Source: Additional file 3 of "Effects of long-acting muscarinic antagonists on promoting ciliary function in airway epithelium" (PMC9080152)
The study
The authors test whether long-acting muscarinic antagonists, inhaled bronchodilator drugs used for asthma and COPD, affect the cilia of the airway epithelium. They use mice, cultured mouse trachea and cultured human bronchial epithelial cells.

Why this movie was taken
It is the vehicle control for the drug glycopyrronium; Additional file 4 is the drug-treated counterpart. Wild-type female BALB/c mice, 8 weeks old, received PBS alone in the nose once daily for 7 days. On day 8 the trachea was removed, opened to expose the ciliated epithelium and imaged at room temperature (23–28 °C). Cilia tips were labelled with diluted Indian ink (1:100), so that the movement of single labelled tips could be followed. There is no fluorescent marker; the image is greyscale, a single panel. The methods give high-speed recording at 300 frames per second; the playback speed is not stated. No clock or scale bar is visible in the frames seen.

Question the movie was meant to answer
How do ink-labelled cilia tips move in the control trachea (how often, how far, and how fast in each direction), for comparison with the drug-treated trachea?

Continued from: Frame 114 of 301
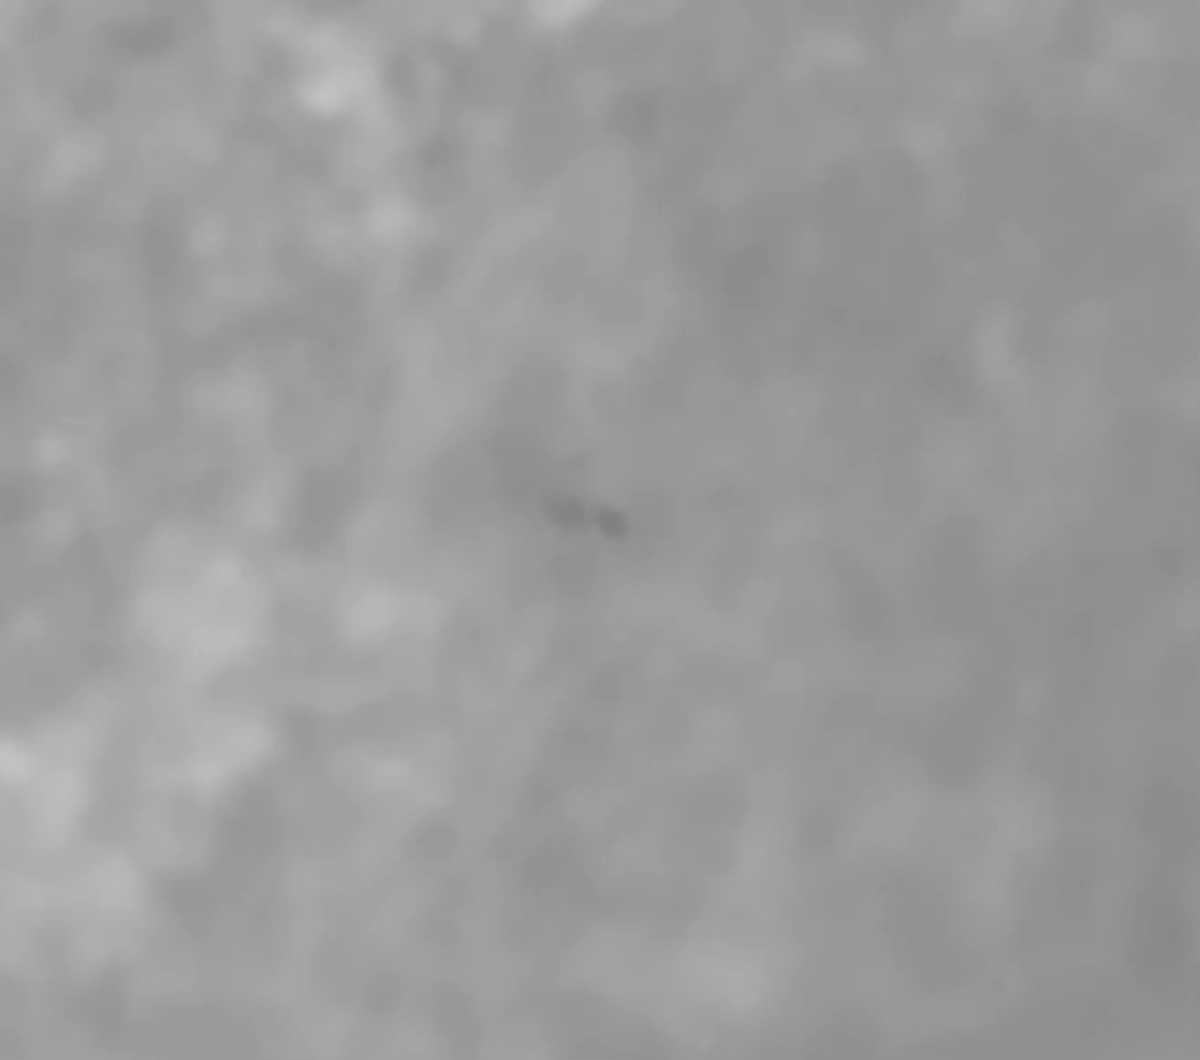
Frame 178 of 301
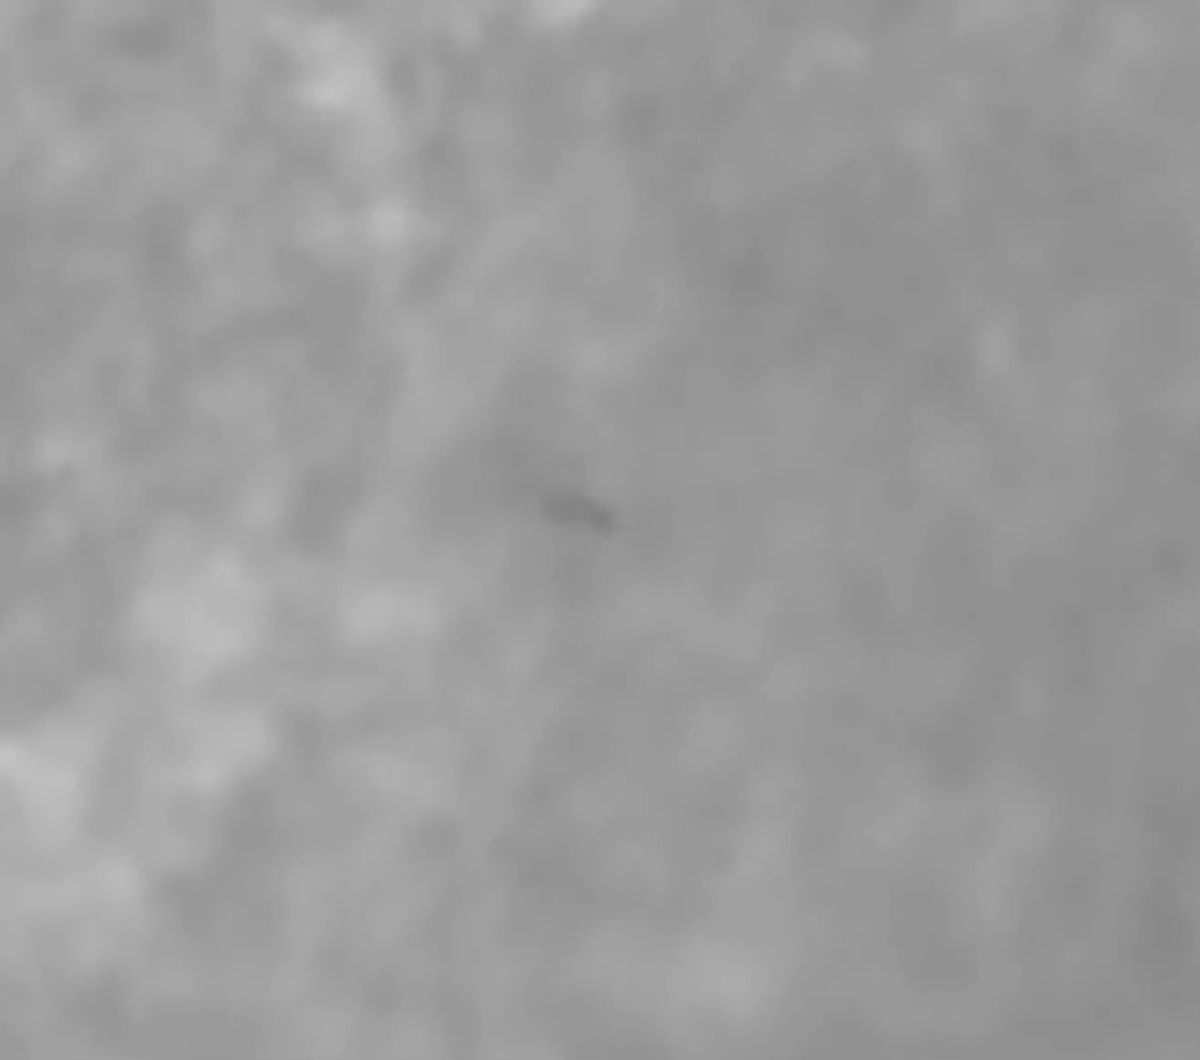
The marked cilium holds its rhythm and reach over about three more beats, so its axoneme and ATP supply remain steady over this short stretch. This trachea has been cut off from its outside nerve supply and still beats, which fits the beat being generated within the cilium. Acetylcholine released locally by the epithelium could still tune it, and this control cannot show whether it does.

In the latest cycle the ink closes into one body, turns within about three frames, then makes most of its outward sweep in about two and reopens into two specks. It creeps back before a quicker return to nearly the same position 21 frames after the cycle began, again about 14 Hz if playback is 300 frames per second. The sweep peaks at roughly twice the fastest return speed, supporting its assignment as the effective stroke. Return, including the slow start, takes about two-thirds of the cycle. The surrounding epithelium shows no lasting change.

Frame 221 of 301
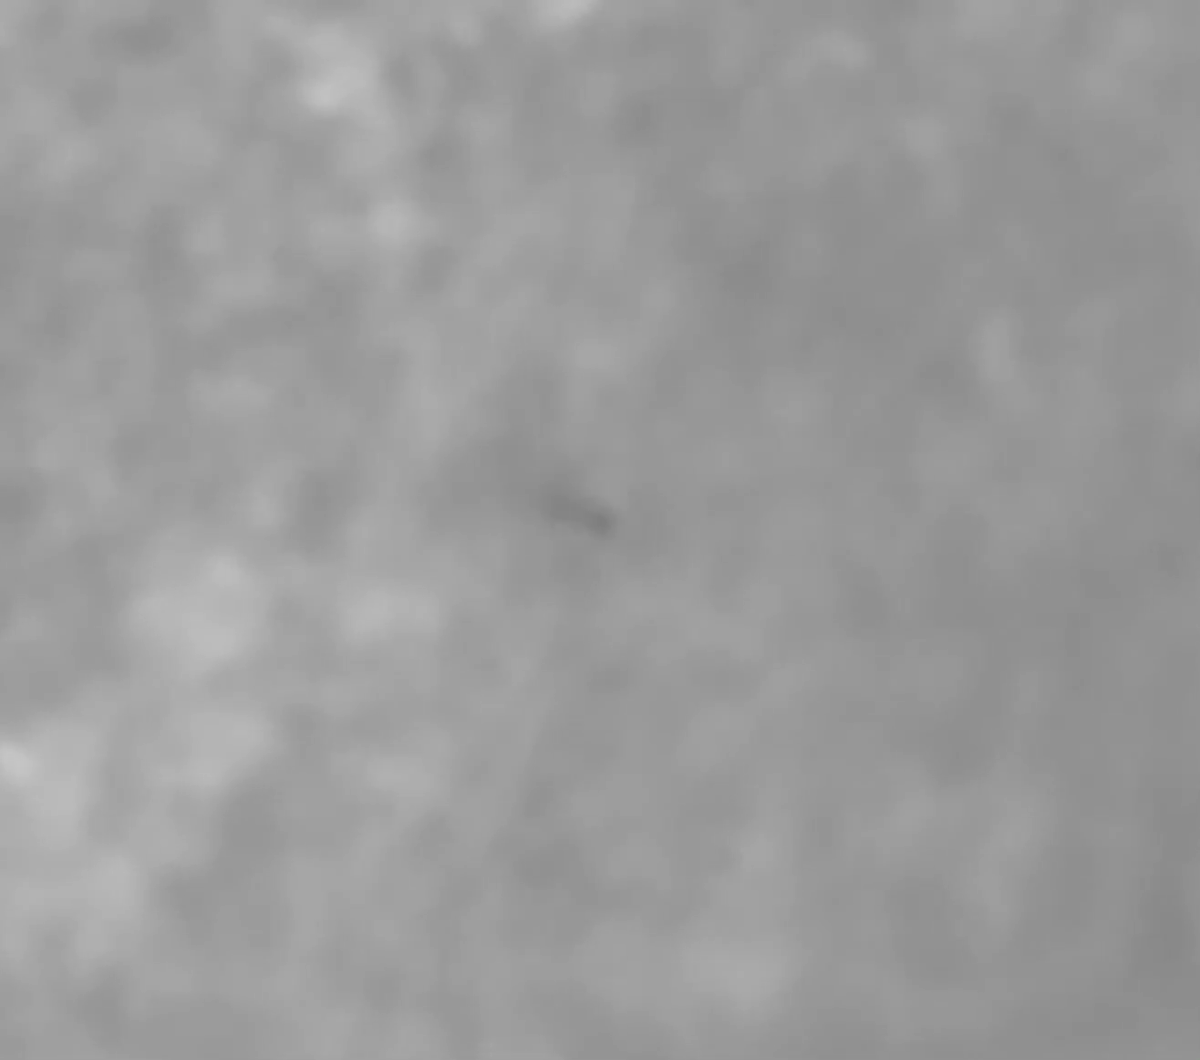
The marked cilium keeps its timing through about two more cycles, but one recovery stroke falls short. In the first of these beats the tip returns at only about two-thirds of its usual top speed and turns back before reaching its usual place near the brighter epithelium, so its reach is about a sixth below average. The next recovery runs the full distance. After 43 frames the ink is back as a short bar in nearly the same place, which gives a period of about 21–22 frames, or close to 14 Hz at 300 frames per second.

The tip otherwise repeats its sequence: it holds at the turning point for two or three frames, covers most of the effective stroke in the next three, rests, then creeps back. In motile cilia generally, outer dynein arms mainly set frequency, whereas inner arms and radial spokes shape the bend. Steady timing with one shallow return therefore probably means that the rhythm held while the recovery bend developed less fully, although uneven load from mucus or neighbouring cilia would fit too. The immediate return to full reach argues against a loss of ATP.

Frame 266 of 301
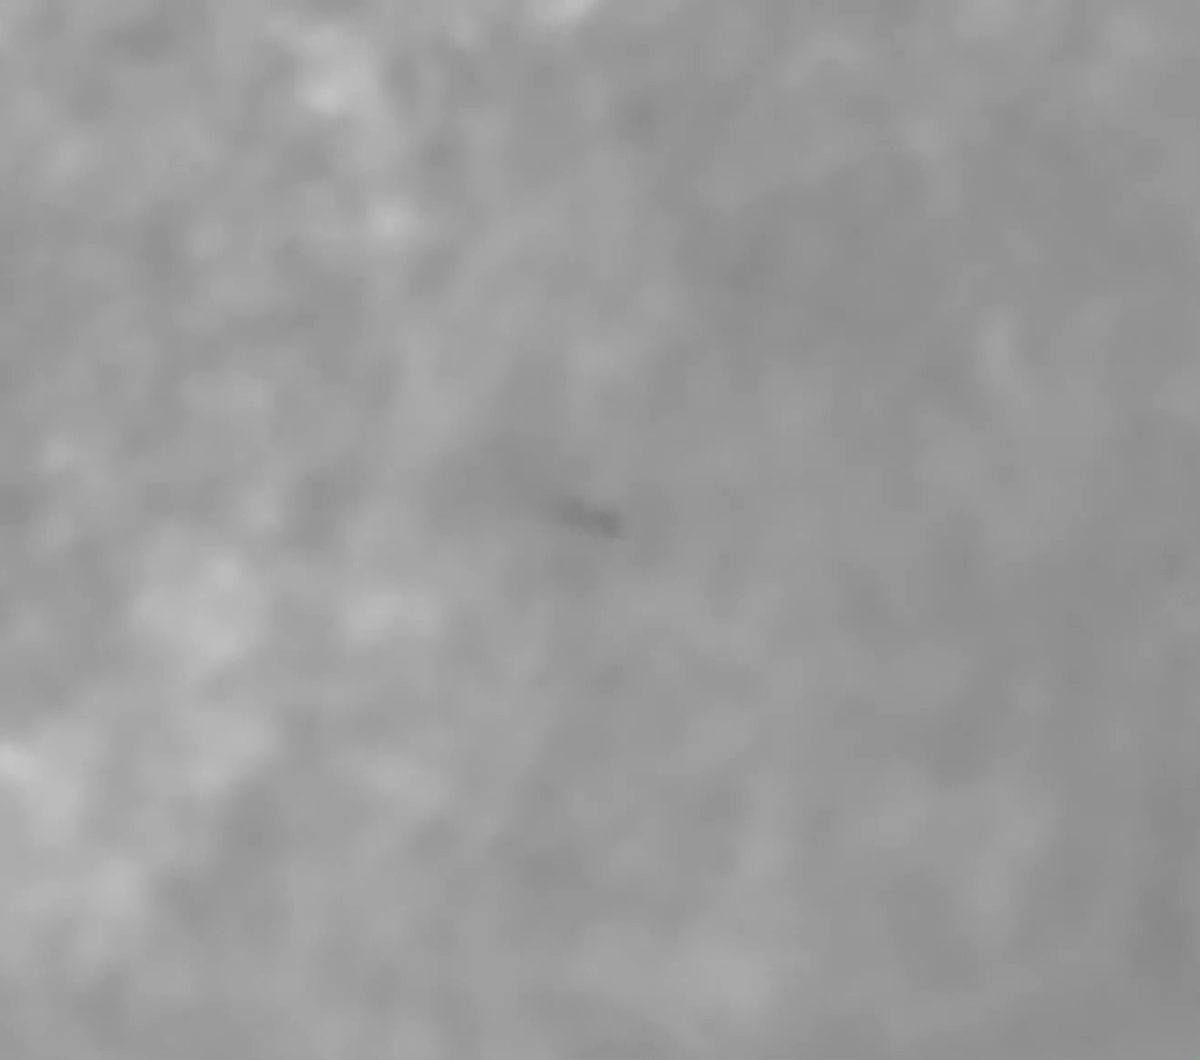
The marked cilium keeps its path and reach but takes longer over the latest beat. The ink needs about 25 frames to come round instead of 21–22, or roughly 12 Hz at 300 frames per second. The strokes themselves look unchanged: the tip closes into one body near the brighter epithelium, makes most of the effective stroke in about three frames, and still peaks at about twice the fastest return speed.

The extra time lies in the rest afterward, where the cilium seems to make a false start. The two specks creep back for about four frames, by roughly an eighth of the full reach, then stop and move outward again over the next five before the real recovery begins. None of the earlier beats shows a comparable outward shift. Probably the dynein switch that starts recovery began and failed to take hold, while the force driving each stroke held; a tug from overlying mucus or from neighbouring cilia could also push the resting tip outward. A fall in ATP or a heavier load would more likely slow the strokes or shorten the reach, and neither is visible in the strokes completed here. One longer beat is best read as normal variation in this control, not as a trend. The surrounding epithelium shows no lasting change.

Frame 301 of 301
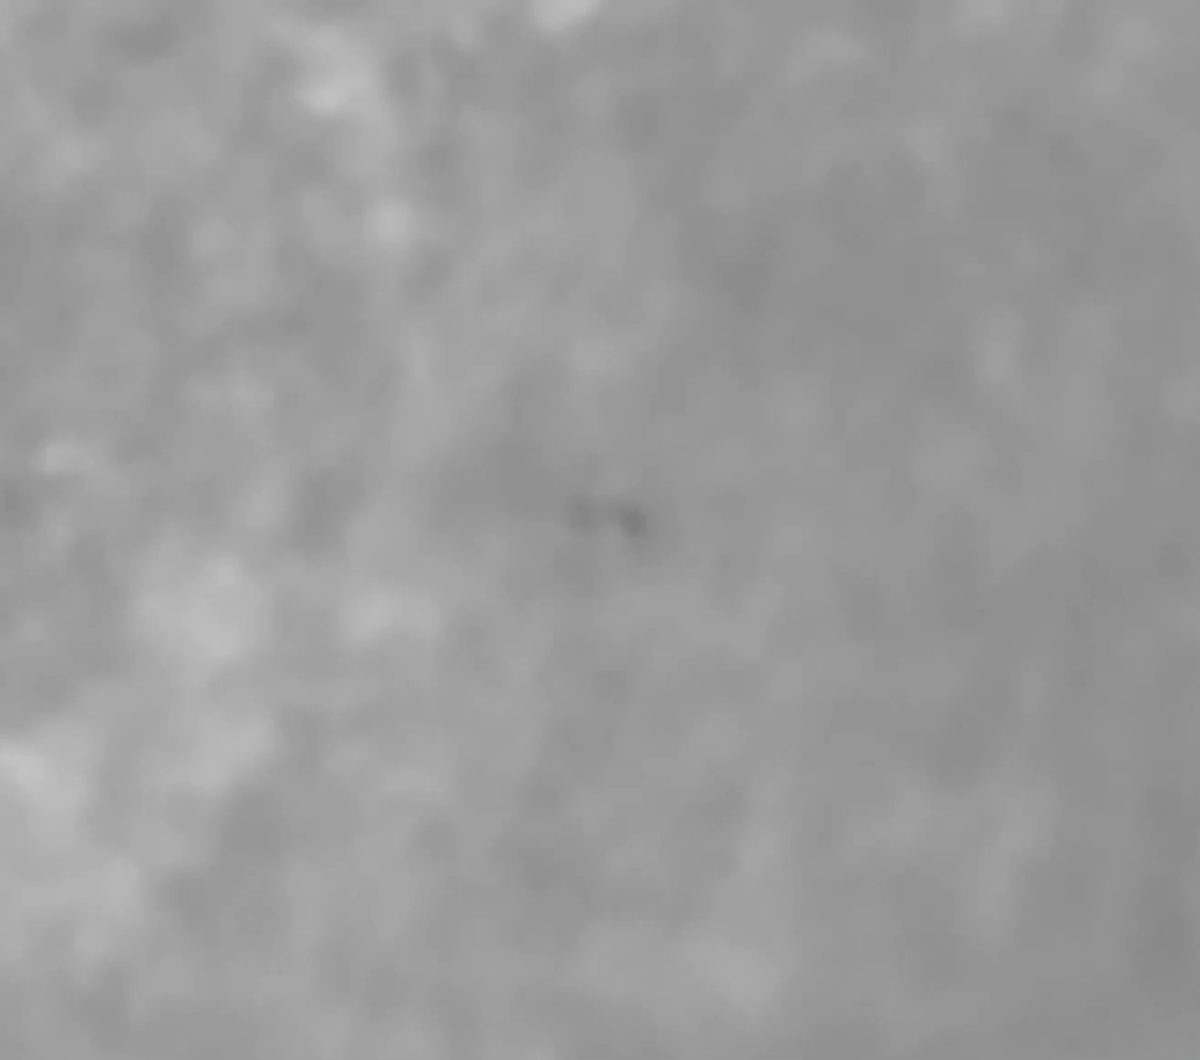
The marked cilium returns to its usual rhythm, so the longer beat noted previously was probably ordinary variation. The recovery that followed the long rest stops short, leaving its reach about a sixth below average, but the next one nearly regains the full distance. The two specks come back to almost the same place after 21 frames, about 14 Hz at 300 frames per second. After resting, the tip creeps back, then speeds up and closes into one body near the brighter epithelium. It makes its effective stroke in about five frames, leaving roughly 16 for turning, rest and recovery.

The last sweep covers about two and a half times the spacing between the specks. Over roughly one second of recording, the axoneme keeps its timing and stroke asymmetry, with small beat-to-beat changes in reach, as expected if ATP supply is steady.

Over the same second the unlabelled carpet flickers faintly in patches a few reaches wide, each at its own rate, from about 12 to 23 Hz, while the patch around the ink flickers at the ink's 14 Hz. Neighbouring cells, or groups of cells, therefore probably beat at their own frequencies rather than locked together across the field. Muscarinic block could alter any of these measures, but this movie cannot test that, and without a scale bar or moving mucus it gives neither absolute speed nor transport.

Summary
An ink-marked ciliary tip in the vehicle-treated mouse trachea beats throughout the recording. If every movie frame is one recorded frame at 300 per second, it lasts about one second. The ink makes 14 rapid outward crossings separated by 13 full beats averaging 21.3 frames, or 14 Hz. In each beat the tip sweeps away from the brighter epithelium in about five frames (17 ms), rests, creeps back, then returns more quickly and closes into one dark body at the opposite turning point. This repeated path fits a tethered cilium better than drifting ink.

Alternating dynein activity on opposite sides of the axoneme is known to bend motile cilia, and the beat continues here without outside nerve supply. The fast leg is probably the effective stroke that pushes mucus and the other leg the recovery stroke, although neither mucus flow nor the larynx is visible. The beat is regular but not identical each time. One beat (frames 252–276) lasts 24 frames, and three recoveries (turning near frames 17, 185 and 273) stop short, leaving a reach 13–17% below average. There is no lasting drift or decline. The unlabelled carpet also flickers rhythmically, in patches with different rates.

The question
The movie answers the question partly. Frequency is clearest: 14 Hz on average, with single beats of 12.4–15 Hz if the 300-per-second assumption holds. Other ink-labelled control mouse tracheae recorded at 300 per second beat at a median of 14.9 Hz, range 10.6–18.8 (PMC7590254), so this tip is typical. Reach averages about two and a half speck spacings (2.1–2.8). The middle 80% of the effective stroke takes about two and a half to four frames, against seven to ten for the return. Peak effective speed averages about twice the fastest return, but the ratio varies, and sweeps near frames 80–125 are gentler. Without a scale bar, micrometres and absolute speeds are unavailable. One tip in one control trachea cannot give animal-to-animal variation or any drug effect, and because carpet rates in this single field run from about 12 to 23 Hz, comparing one tip here with one tip in the treated trachea would not be safe.

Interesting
1. Beat length varies mainly in the rest and slow early return. The time spent beyond mid-reach ranges from 12 to 17 frames and tracks beat length closely, while the remainder stays at 7–8. In the longest beat the tip starts back, reverses outward, then recovers, as if the switch to recovery first failed. The dynein switch that starts recovery may therefore be less tightly timed than the strokes, though a tug from mucus or neighbours could also explain the false start. Confidence is moderate, from 13 beats and one false start. Tracking many tips while altering calcium or ATP would test it.

2. The return has two phases, a creep and then a quicker run. A new bend may travel up the shaft before the tip moves much. The pattern is fairly certain, the cause is not. Side-view imaging of whole cilia would show it.

3. Patches of carpet a few reaches wide flicker at about 12, 14, 16, 17, 19 and 23 Hz, and the rates persist in both halves of the movie. Each patch is probably one cell or a small group whose cilia share a rhythm, with no single frequency locking the field. The flicker is faint and cell borders are not visible, so the match to cells is a guess. Marking borders while recording the flicker would test it.

4. The two specks close together near the brighter epithelium and separate again each beat. They may mark one tilting shaft, or neighbours slightly out of phase, which would hint at a local metachronal wave. I cannot choose between these. Sparse fluorescent labelling of shafts and tips, imaged fast in three dimensions, would decide.

